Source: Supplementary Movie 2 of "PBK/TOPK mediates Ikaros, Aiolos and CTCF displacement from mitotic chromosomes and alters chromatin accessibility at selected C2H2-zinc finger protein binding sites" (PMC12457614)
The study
The authors ask how DNA-binding proteins behave when cells divide, and which mitotic kinases control this. They start with Ikaros, a lymphoid C2H2-zinc finger transcription factor, in cultured mouse preB cells.

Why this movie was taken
It is part of the basic description of Ikaros in living, unfixed cells, to check that antibody staining was not distorted by fixation. The cells are Abelson-transformed mouse preB cells, knock-in clone 1.2, in which mNeonGreen is fused to Ikaros at its own gene, Ikzf1 (heterozygous; the other allele carries a frameshift mutation). No kinase inhibitor is mentioned for this movie. DNA is labelled with SiR-DNA. Three panels show the same field: left, SiR-DNA (grey); middle, Ikaros-mNeonGreen (grey); right, merge with SiR-DNA in magenta and Ikaros-mNeonGreen in green. Spinning-disk confocal, 60x objective; z-stacks with 3 µm steps were taken every 3 min; whether each frame is one plane or a projection is not stated. 34 frames, no printed clock. Scale bar 5 µm.

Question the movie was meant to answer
Where is Ikaros relative to the DNA as a living cell passes through mitosis, and does this change over time?

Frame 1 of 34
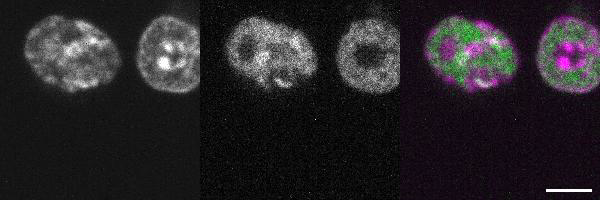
These are mouse preB cells, lymphoid precursors in which Ikaros, a C2H2 zinc-finger transcription factor, binds DNA to control developmental and proliferation genes. Its single functional allele carries mNeonGreen, so the signal reports Ikaros made from its own gene, while SiR-DNA shows the chromatin. In other work, Ikaros in cycling lymphocytes also gathers at pericentromeric heterochromatin, and many C2H2 zinc-finger proteins lose DNA binding in mitosis when the linkers between their fingers are phosphorylated. The movie asks whether Ikaros stays with chromosomes or leaves them in a living cell, and when it comes back.

Both cells still have intact-looking nuclei: Ikaros is confined to the nuclear area, with almost none in the surrounding cytoplasm, and no separate chromosomes are visible. Ikaros fills the nucleoplasm but is depleted from rounded regions that are probably nucleoli. In the partly visible neighbour, dense DNA clusters, probably chromocentres beside a nucleolus, contain little Ikaros. In the complete cell, Ikaros concentrates in a curved patch on dense DNA at the nuclear edge, probably pericentromeric heterochromatin, so its enrichment there is selective. This cell's coarse, patchy chromatin could mean late G2 or early prophase, but one frame cannot establish that.

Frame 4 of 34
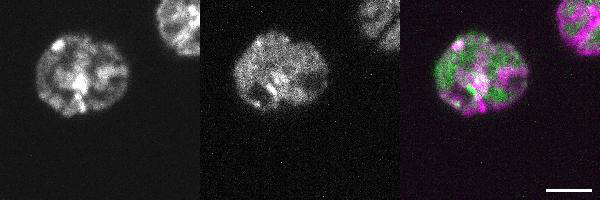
The cell has not entered visible mitosis over these 9 minutes: Ikaros remains confined to the nucleus, so the nuclear envelope is probably still closed, and the chromatin stays patchy without resolving into separate chromosomes. Late G2 remains possible, but this interval does not strengthen the case. The nucleus changes shape and becomes notched by frame 4, probably as this loosely attached cell moves and turns, which also brings different chromatin into the optical section.

Bright Ikaros foci beside the central dense DNA persist from frame 2 to frame 4, so they are stable assemblies rather than noise. Some overlap that DNA, but the brightest lies mostly along its edge, next to an Ikaros-poor region that is probably a nucleolus. My earlier pericentromeric reading therefore now looks too simple: Ikaros may concentrate at heterochromatin borders or in a nearby body, although movement between channel exposures could cause some offset. Most Ikaros remains spread through the less dense nucleoplasm.

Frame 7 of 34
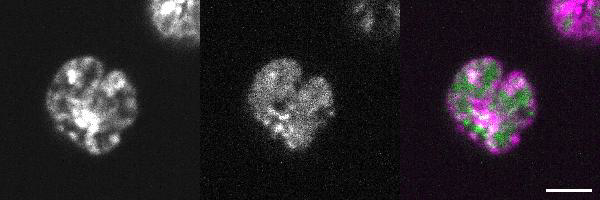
The cell still has not visibly entered mitosis after another 9 minutes: Ikaros ends sharply at the nuclear edge and stays out of the cytoplasm, so the nuclear envelope is probably still an effective barrier. Chromatin looks somewhat more clumped by frame 7, which would fit early condensation, but no chromosome threads are distinct and a shift in the optical section could produce the same look.

The notch persists through every frame and deepens into a cleft by frame 7, so it is a real infolding of the nucleus, not just a momentary shape change. Its cause is unclear; cytoskeletal or centrosomal pressure is possible.

Ikaros foci stay beside the central dense DNA but regroup between frames, so the earlier "stable assemblies" was too strong: the enriched region persists, while individual foci may move or leave the plane. A peripheral dense DNA cluster contains clear Ikaros in frames 4 and 5, whereas other dense DNA holds little, supporting selective enrichment rather than binding in proportion to DNA.

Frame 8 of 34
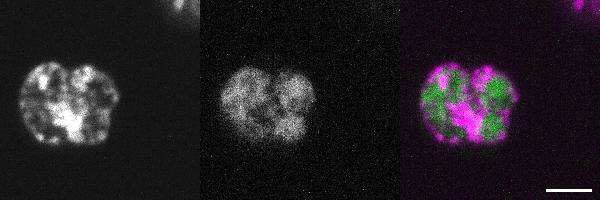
Ikaros has probably begun to let go of chromatin while still inside the nucleus, the first sign that this cell may be entering prophase. Within one 3-minute interval the bright Ikaros foci beside the central dense DNA disappear. In frame 7 the densest DNA carried about 1.4 times the nuclear average of Ikaros; now it carries slightly less than average. The central DNA mass and the dense cluster in the smaller lobe fall to about two-thirds of the level in the DNA-poor spaces, and the cluster in the larger lobe drops to the same level as those spaces. So the excess on dense DNA is lost, though these regions are not empty. A shift in the optical section could hide the foci, but it explains less well the loss from several dense DNA regions at once.

Ikaros still stays out of the cytoplasm, so the nuclear envelope probably remains a working barrier and the release would precede its breakdown. Dense DNA lies in clumps along the nuclear edge, which fits early condensation, though no chromosome threads are distinct. Early mitotic kinase activity could cause the release: in HeLa cells, zinc-finger linker phosphorylation starts inside the nucleus in mid-to-late prophase (PMC4359306), but nothing here tests that. The cleft persists and a second indentation appears, possibly from prophase centrosomes and microtubules pressing on the nucleus.

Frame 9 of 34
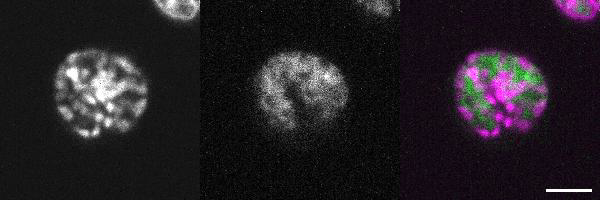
The cell now looks to be in prophase: within 3 minutes its chromatin has resolved from broad clumps into many separate short rods and dots, many of them along the nuclear edge, as expected when chromosomes condense against a still-present envelope. This makes frame 8 more convincing as the start of mitotic entry.

Ikaros is brightest in the spaces between the condensing chromosomes and shows no overall enrichment on dense DNA, so the change seen in frame 8 has held. It has not visibly gone further: the central DNA mass still overlaps nearly as much Ikaros as the spaces do, and one bright peripheral cluster slightly more, through incomplete release or blur from other depths. Ikaros is clearly low on a group of rods near one side. Ikaros has not flooded the cytoplasm, so the envelope is probably still largely closed; its softer border on that side could be early leakage or a slanted optical section.

The DNA outline has rounded up and lost its cleft and second indentation, through mitotic rounding or rotation. However, an Ikaros-poor wedge runs into the nucleus among those rods, so an infolding may persist just above or below this section, and centrosome pressure remains possible.

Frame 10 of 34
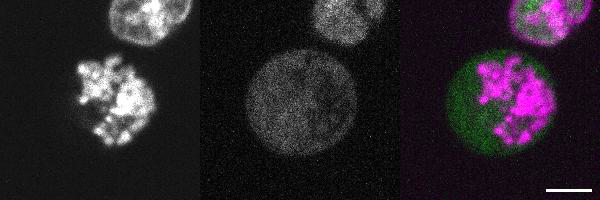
The nuclear envelope has broken down within this 3-minute interval, and the cell has entered prometaphase. Ikaros, confined to the nucleus in frame 9, now spreads evenly to the edge of a round cell about 12 µm across, so the barrier holding it is gone. The signal is dimmer, mostly as expected if the same protein is diluted into a volume nearly twice that of the nucleus; the neighbour's Ikaros remains nuclear and brighter, which argues against general bleaching.

The chromosomes have pulled away from their nuclear-rim positions into a lumpy, off-centre cluster with short arms projecting, probably as spindle microtubules begin to capture and move them. Ikaros is lower over this cluster than in the cytoplasm and marks no chromosome, so most of it is not bound to DNA. The remaining signal there could be blur, protein between chromosomes, or weak binding. Since Ikaros had already left most dense chromatin by frames 8 and 9, its release probably began before envelope breakdown rather than resulting from it.

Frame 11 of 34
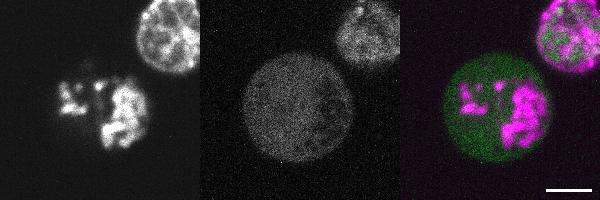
The cell remains in prometaphase, with its chromosomes being rearranged but not yet aligned. The single lumpy cluster now appears as a large mass near one side of the cell and a smaller group of short arms across a gap. Spindle microtubules are probably moving chromosomes around a central space that the spindle occupies, so one section cuts a ring or cup of chromosomes in two places. The smaller group could instead be chromosomes not yet gathered in. This is not anaphase: the groups are very unequal and no metaphase plate has formed.

Ikaros still fills the whole cell at about the same level, so it has simply stayed dispersed, with no sign of rapid destruction. Darker patches in its signal match parts of the large chromosome mass, which strengthens the case that Ikaros is largely excluded from condensed chromatin. Over the smaller group, depletion is unclear, perhaps because cytoplasm above and below adds signal. The neighbour's Ikaros remains nuclear and textured, so the dispersal belongs to the mitotic cell.

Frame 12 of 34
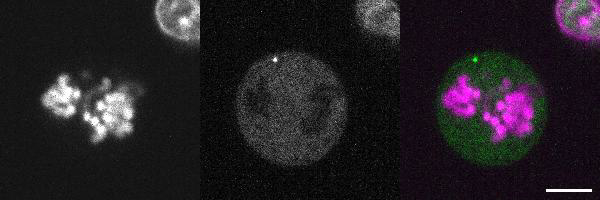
The cell is still in prometaphase, 6 minutes after envelope breakdown was first seen, and its chromosomes have been rearranged again without forming a plate. The smaller group is now a fuller, compact cluster, and only a narrow gap separates it from the larger one. This fits spindle microtubules moving chromosomes around a ring or cup, although cell rotation or a shifted section could also bring more chromosomes into view. The groups remain unequal and irregular, so this is not anaphase. Bright dots on the chromosomes, several facing the gap, are probably the DNA-dense pericentromeric ends of mouse chromosomes.

Ikaros remains dispersed at a similar level, but is now visibly depleted over both groups, resolving the uncertainty about the smaller one in frame 11. Even the bright DNA dots show no Ikaros enrichment, so stable retention at pericentromeres looks unlikely here. A single bright Ikaros-channel spot near the cell edge lies away from DNA; it could be a small aggregate or a camera artefact, and one frame cannot decide.

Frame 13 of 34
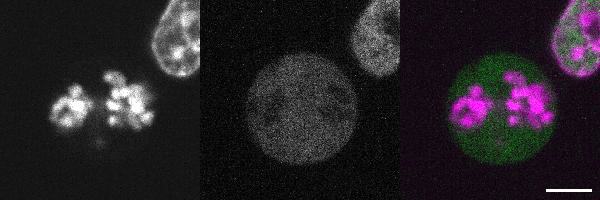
The cell is still in prometaphase about 9 minutes after envelope breakdown was first seen, with no plate formed. The gap between its two chromosome groups has widened to roughly 1.5 µm and is clear of bright DNA. Several DNA-dense dots on the larger group, probably pericentromeric ends, face this gap. That fits a ring or cup of chromosomes around the spindle, with centromeres turned inward and arms outward. It also argues against anaphase, when centromeres would lead away from the gap. The smaller group now surrounds a DNA-poor hole, so its chromosomes are probably loosely packed, though rotation or a shifted section could contribute.

Ikaros remains dispersed at a similar level and is still lower over both groups, though the contrast is weaker than in frame 12. It does not mark the DNA-dense dots, again giving no sign of pericentromeric retention. The isolated Ikaros-channel spot has gone, making a camera artefact or a briefly in-plane particle more likely than a lasting Ikaros structure.

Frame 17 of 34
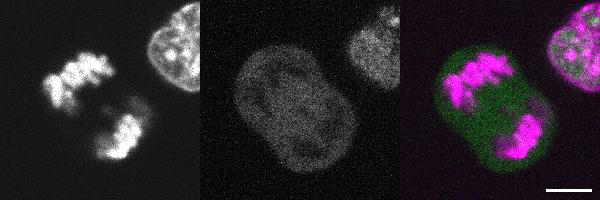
The cell finished aligning its chromosomes and has now separated them. By frame 14 the chromosomes bridge the former gap in a loose band across the cell, and by frames 15 and 16 they form a thicker, uneven plate, probably as paired kinetochore pulling balances. Anaphase then starts within one 3-minute interval, 18 to 21 minutes after envelope breakdown was first seen, presumably once the checkpoint is satisfied and cohesin is cleaved. By frame 17 the two sets lie about 8 µm apart, and the cell has lengthened with a shallow waist, so furrowing is beginning. One set looks smaller, probably because it is tilted through the section.

Ikaros stays dispersed and clearly depleted over both the plate and the separating sets, so separation alone does not bring it back. Any weak binding remains unresolved.

The Ikaros-channel spot returns at the cell edge in frames 14 and 15, moving with it, so my camera-artefact reading now looks unlikely; a small particle entering and leaving the plane fits better.

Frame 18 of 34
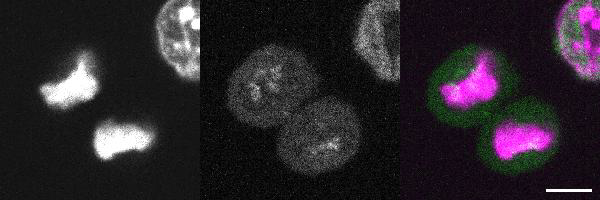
The daughter cells have entered telophase, and Ikaros has begun returning to chromatin, about 24 minutes after envelope breakdown was first seen. In frame 17 both chromosome sets were dark in the Ikaros channel; now bright Ikaros patches lie on both DNA masses, several in one daughter and one elongated patch in the other. The near-simultaneous return within 3 minutes points to a shared switch acting on existing protein, probably falling mitotic kinase activity and phosphatases removing phosphates from the zinc-finger linkers.

Most Ikaros still fills the cytoplasm, so rebinding probably precedes substantial nuclear import. It is also selective: the patches cover only part of the DNA. Pericentromeric clusters are likely sites, but the DNA signal is too saturated to show them.

The chromosome sets have packed into smooth masses, still about 8 µm apart, while the shallow waist has closed to a narrow junction. Cytokinesis is therefore well advanced, though final separation cannot be judged.

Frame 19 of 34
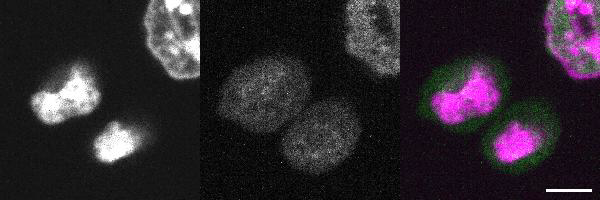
The daughter cells are in telophase and are keeping the Ikaros that returned to their chromatin, while its bright patches even out. About 27 minutes after envelope breakdown was first seen, Ikaros over both DNA masses is as bright as in frame 18 on average and about 1.3 times the surrounding cytoplasm, whereas over the separating chromosomes of frame 17 it was only about two-thirds of it. The return has therefore lasted into a second frame in both daughters. The first bright sites have probably been joined by weaker contacts over more of the chromatin, although a shifted section could also hide some patches. The remaining brighter Ikaros leans toward each old spindle pole by about 1 µm, where anaphase leaves the centromere ends of mouse chromosomes, so pericentromeric DNA is a plausible first site.

The cytoplasm has dimmed slightly, so some Ikaros is moving to the DNA region by binding, early import or both; no envelope marker separates these. The larger DNA mass shows lobes and paler gaps as packed chromosomes begin to decondense. The other looks smaller and more compact, probably because that daughter has turned or the section has shifted.

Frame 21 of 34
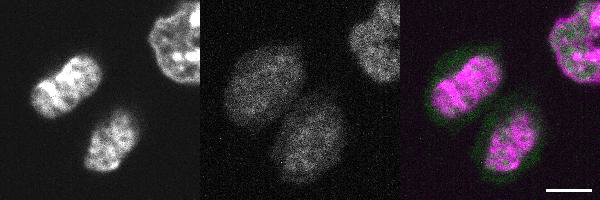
The daughter cells are rebuilding interphase nuclei and steadily gathering Ikaros in them, about 33 minutes after envelope breakdown was first seen. Ikaros over the DNA rises to about 1.5 times the surrounding cytoplasm in frame 20 and nearly twice it in frame 21, in both daughters, as the DNA region brightens and the cytoplasm dims. This continues the return begun on telophase chromatin. Early import through a resealing envelope, retention by DNA binding, or both would explain the transfer. The neighbour's Ikaros stays constant, so the change belongs to these cells.

Chromatin keeps decondensing: both DNA masses, still dense in frame 19, become rounder and more textured by frame 21, with paler regions opening between bright clumps. In one daughter, bright DNA bands gather beside a notch facing away from the sister. These are probably pericentromeric clusters still near the old spindle pole, where anaphase pulling left them. Ikaros does not clearly mark these bands and now covers the chromatin broadly, so the strong patches of frame 18 look like an early stage of the return. Much Ikaros remains cytoplasmic.

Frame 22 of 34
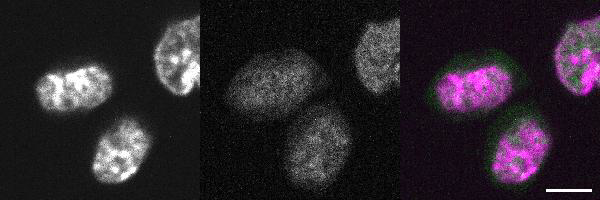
The daughter cells are in very early G1, and Ikaros is still moving into their nuclei while chromatin reorganises. About 36 minutes after envelope breakdown was first seen, Ikaros over the DNA is about twice the level in the surrounding cytoplasm in both daughters, slightly above frame 21, and a dim cytoplasmic rim persists. The gain in these 3 minutes is modest, so the transfer is gradual, as expected if import and retention build up as the envelope reseals.

One daughter's chromatin shows distinct bright clumps around a DNA-poor space roughly 1 to 1.5 µm wide, which was less obvious in frame 21. This is probably a reforming nucleolus with pericentromeric DNA gathering around it, the arrangement seen in the interphase neighbour, although the daughter may also have turned. The other daughter keeps its constricted nucleus and dense bands.

Ikaros is grainy and does not clearly follow the dense clumps, giving no sign that the bright foci seen beside dense DNA before mitosis have been restored. The neighbour's sharply nuclear Ikaros shows that recovery is not complete.

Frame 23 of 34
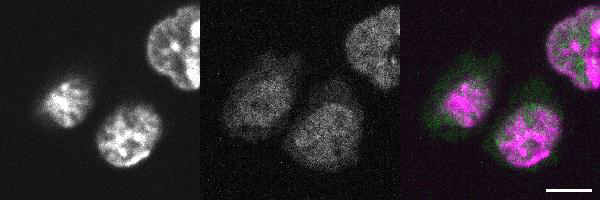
The daughter cells now hold Ikaros in areas with a clearer nuclear edge, about 39 minutes after envelope breakdown was first seen. Ikaros over the DNA remains roughly twice the cytoplasmic level, little changed from frame 22, so this is a sharper boundary more than a sudden gain. The boundary is sharpest in the daughter with the rounder nucleus, so its envelope is probably sealed and importing, with nuclear retention possibly helping; a cleaner section through the nucleus would also sharpen it. Cytoplasmic Ikaros remains, so recovery is incomplete.

Inside the rounder nucleus, the DNA-poor space, its surrounding clumps and the dense band at the nuclear edge all persist, strengthening the reading of a reforming nucleolus with heterochromatin around it. Ikaros does not follow these dense clumps, so nuclear return is running ahead of any visible heterochromatin enrichment. The other daughter's nucleus looks much smaller and rounder, probably because the cell turned or the section shifted, rather than because it shrank.

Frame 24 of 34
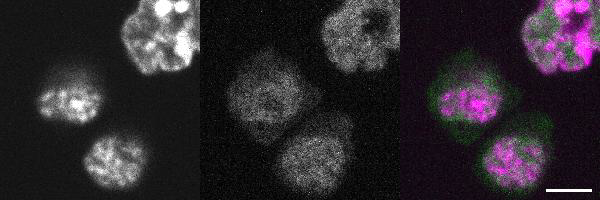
The daughter cells are holding the nuclear Ikaros they regained, with no rise common to both about 42 minutes after envelope breakdown was first seen. The rounder nucleus contains just over twice as much Ikaros as the dim cytoplasm beside it, much as before, and its clear edge persists. An effective envelope and continuing import, with nuclear retention, would maintain it. In the other daughter, the Ikaros-rich area reaches beyond the sharp DNA clumps into hazier DNA, probably because its nucleus is tilted through the section, which also lowers the contrast with its cytoplasm.

Ikaros still does not mark dense chromatin in either daughter; in the tilted one, it looks lower near the brightest clump. Selective heterochromatin enrichment has therefore not visibly returned. The DNA-poor space and dense edge band have disappeared from the rounder nucleus, more likely through rotation or a shifted section than a 3-minute loss, so my nucleolus reading remains unconfirmed. The neighbour, by contrast, shows a large Ikaros-free, DNA-poor space bordered by dense DNA, as expected for a mature nucleolus.

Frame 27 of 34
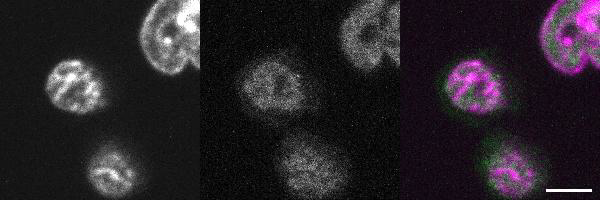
The daughter cells are keeping Ikaros in their nuclei, and one seems to be concentrating it further, about 51 minutes after envelope breakdown was first seen. In that daughter, formerly the tilted one, a round nucleus with a clear Ikaros edge stands out from very dim cytoplasm by frame 27. Continued import and retention fit, although a squarer section through the nucleus would also sharpen the step. Its sister lies partly out of plane, so its blurrier Ikaros signal cannot show whether the two differ.

The sharper daughter's chromatin now forms thick bands with wider gaps. Ikaros enters some gaps but stays low in one small DNA-poor space in frames 25 to 27, probably a reforming nucleolus. The low Ikaros in frame 24 may therefore have been this space rather than exclusion by the bright clump. Ikaros still does not follow dense DNA, so heterochromatin enrichment has not visibly returned. The nuclei also move about 2 µm farther apart as the daughters separate, though abscission remains unproven.

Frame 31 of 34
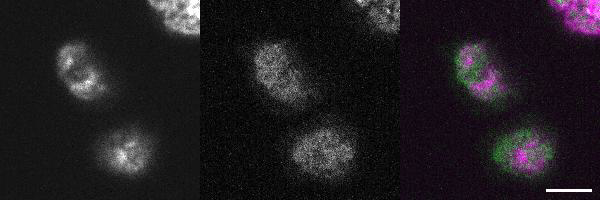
Both daughters now hold Ikaros mainly in their nuclei, about 63 minutes after envelope breakdown was first seen. The sister that was blurred in frame 27 shows a clear Ikaros-rich oval with dim cytoplasm from frame 29, so the two daughters probably recovered alike and that blur came from focus. Import and retention appear to be working in early G1, though section changes prevent judging whether Ikaros is still rising.

In the other daughter, an Ikaros-poor space within the chromatin persists through frames 28 to 30, strengthening the reading of a reforming nucleolus. Its loss in frame 31, when the nucleus looks two-lobed, probably reflects turning.

Ikaros still does not follow dense DNA in either daughter. However, the neighbour's compact chromocentres in frames 28 and 29 hold only about as much Ikaros as the rest of its nucleus, with its Ikaros-poor area lying over the probable nucleolus instead. I was therefore wrong to treat missing heterochromatin enrichment as a sign of incomplete recovery: an interphase nucleus can lack strong enrichment too.

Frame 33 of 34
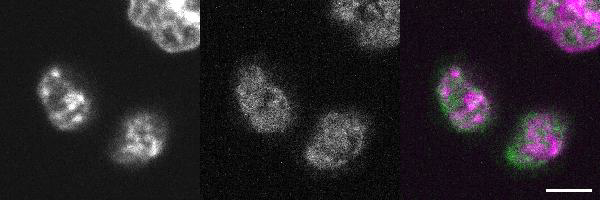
Both daughters now have interphase-like early G1 nuclei with Ikaros firmly nuclear, about 69 minutes after envelope breakdown was first seen. Each nucleus fills with Ikaros up to a clear edge while the cytoplasm is nearly dark, and in frame 33 its level looks similar to the neighbour's. Import and retention have therefore probably restored most of the interphase distribution. The clearer chromatin detail in frame 32 is mostly a better section, but it reveals compact chromocentres and a dense peripheral rim like the neighbour's.

Ikaros has returned mainly to less dense chromatin. In the more elongated daughter it is lower at or beside the largest DNA clump, while the main DNA-poor space contains it, so I should weaken my nucleolus reading for that daughter. In its sister, Ikaros extends into a side of the nucleus with dim DNA in all three frames, though tilt or movement between channels may exaggerate this. None of this shows how much Ikaros is bound to DNA rather than freely diffusing.

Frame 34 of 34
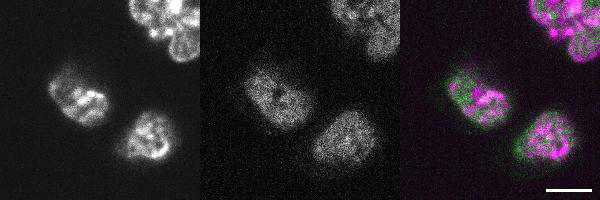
Both daughters keep Ikaros nuclear in early G1, with no further rise evident about 72 minutes after envelope breakdown was first seen; the cells have drifted, but the distribution is stable. In the more elongated daughter, a small, distinct Ikaros-poor spot now coincides with very dense DNA at the nucleus's middle, while the DNA-poor side is filled with Ikaros. This supports partial exclusion from a chromocentre and further weakens my nucleolus reading for that daughter. In its sister, Ikaros again extends beyond the dense DNA on the side facing the first daughter, so this is not a one-frame effect, although tilt or movement between channels could still contribute.

Across the movie, Ikaros loses its enrichment on dense chromatin by prophase, disperses when the envelope breaks down and is depleted over chromosomes through anaphase. It returns to chromatin in telophase, first as bright patches, and then rises steadily over the DNA as the daughters rebuild their nuclei. The patches, present while most Ikaros was still cytoplasmic, suggest renewed DNA binding; the later rise also reflects import. Falling mitotic kinase activity probably permits the rebinding, but the mechanism is untested here.

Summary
Ikaros in this preB cell is held in the nucleus by the envelope and, within it, probably by selective chromatin contacts; mitosis removes both and telophase starts to restore them. From 0 to 18 min it was nuclear, with bright foci on and beside dense DNA, which carried about 1.3–1.5 times the nuclear average from 3 min on. At 21 min the foci and this excess disappeared, and by 24 min chromosomes were condensing. The envelope had broken down by 27 min, and Ikaros spread, diluted, through the cell. Spindle forces probably drove the chromosome rearrangements that led to an uneven plate at 42–45 min. Anaphase was under way by 48 min, with Ikaros over DNA still about two-thirds of the cytoplasmic level. At 51 min bright Ikaros patches appeared on both telophase DNA masses. They evened out by 54 min, but Ikaros stayed on the DNA and rose from about 1.2 times the cytoplasm at 51 min to about twice it by 60–63 min, probably through rebinding, import and retention. By 96–99 min both daughters had early G1-like nuclei. In other cells, zinc-finger linkers become phosphorylated in mid-to-late prophase and lose the phosphate gradually in telophase (PMC4359306), which fits this timing but was not tested here.

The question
The movie answers clearly for bulk location, and yes, it changes. Ikaros is nuclear before mitosis (frames 1–7), loses its enrichment on dense chromatin in late G2 or prophase (frames 8–9), and fills the cell, with lower signal over chromosomes, from prometaphase through anaphase (frames 10–17). It returns to the DNA in telophase (frame 18) and accumulates there without reversal as the nuclei re-form (frames 19–23). It answers only partly for DNA binding: depletion over chromosomes rules out strong bulk retention, but weak or brief binding could be missed. The telophase patches suggest rebinding while most Ikaros is still cytoplasmic; the later nuclear rise mixes binding with import. The detailed timing comes from one dividing cell, sampled every 3 min with possible focus shifts, but the study's three other filmed clones show the same depletion and telophase return.

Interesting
First, Ikaros seems to leave dense chromatin before the envelope opens (frames 8–9). Early kinase activity inside the nucleus could cause this; moderately sure, because focus may have shifted, though another clone (2.2) also loses its foci in the frame before the envelope opens. Fast 3D imaging with an envelope marker, plus linker mutants that cannot be phosphorylated, would test it.

Second, Ikaros returns to both telophase DNA masses at once as patches lying toward the old spindle poles, then covers the chromatin more evenly (frames 18–21). Pericentromeric DNA may be rebound first and other sites later. I am confident the return is real and lasting, since both daughters and the other clones show it, but unsure of the sites and whether the patches spread or moved out of plane. Imaging every 20–30 s with centromere and envelope markers, FRAP and a DNA-binding mutant would help.

Third, Ikaros was enriched on dense DNA before mitosis, but not in the early G1 daughters, where one dense clump looks Ikaros-poor (frame 34). Heterochromatin association may vary with cell-cycle stage; low confidence, since the neighbour, of unknown stage, had Ikaros-poor dense DNA in frames 1–2 but near-average levels on its chromocentres in frames 28–29. Tracking many cells with cell-cycle and chromocentre markers would test it.

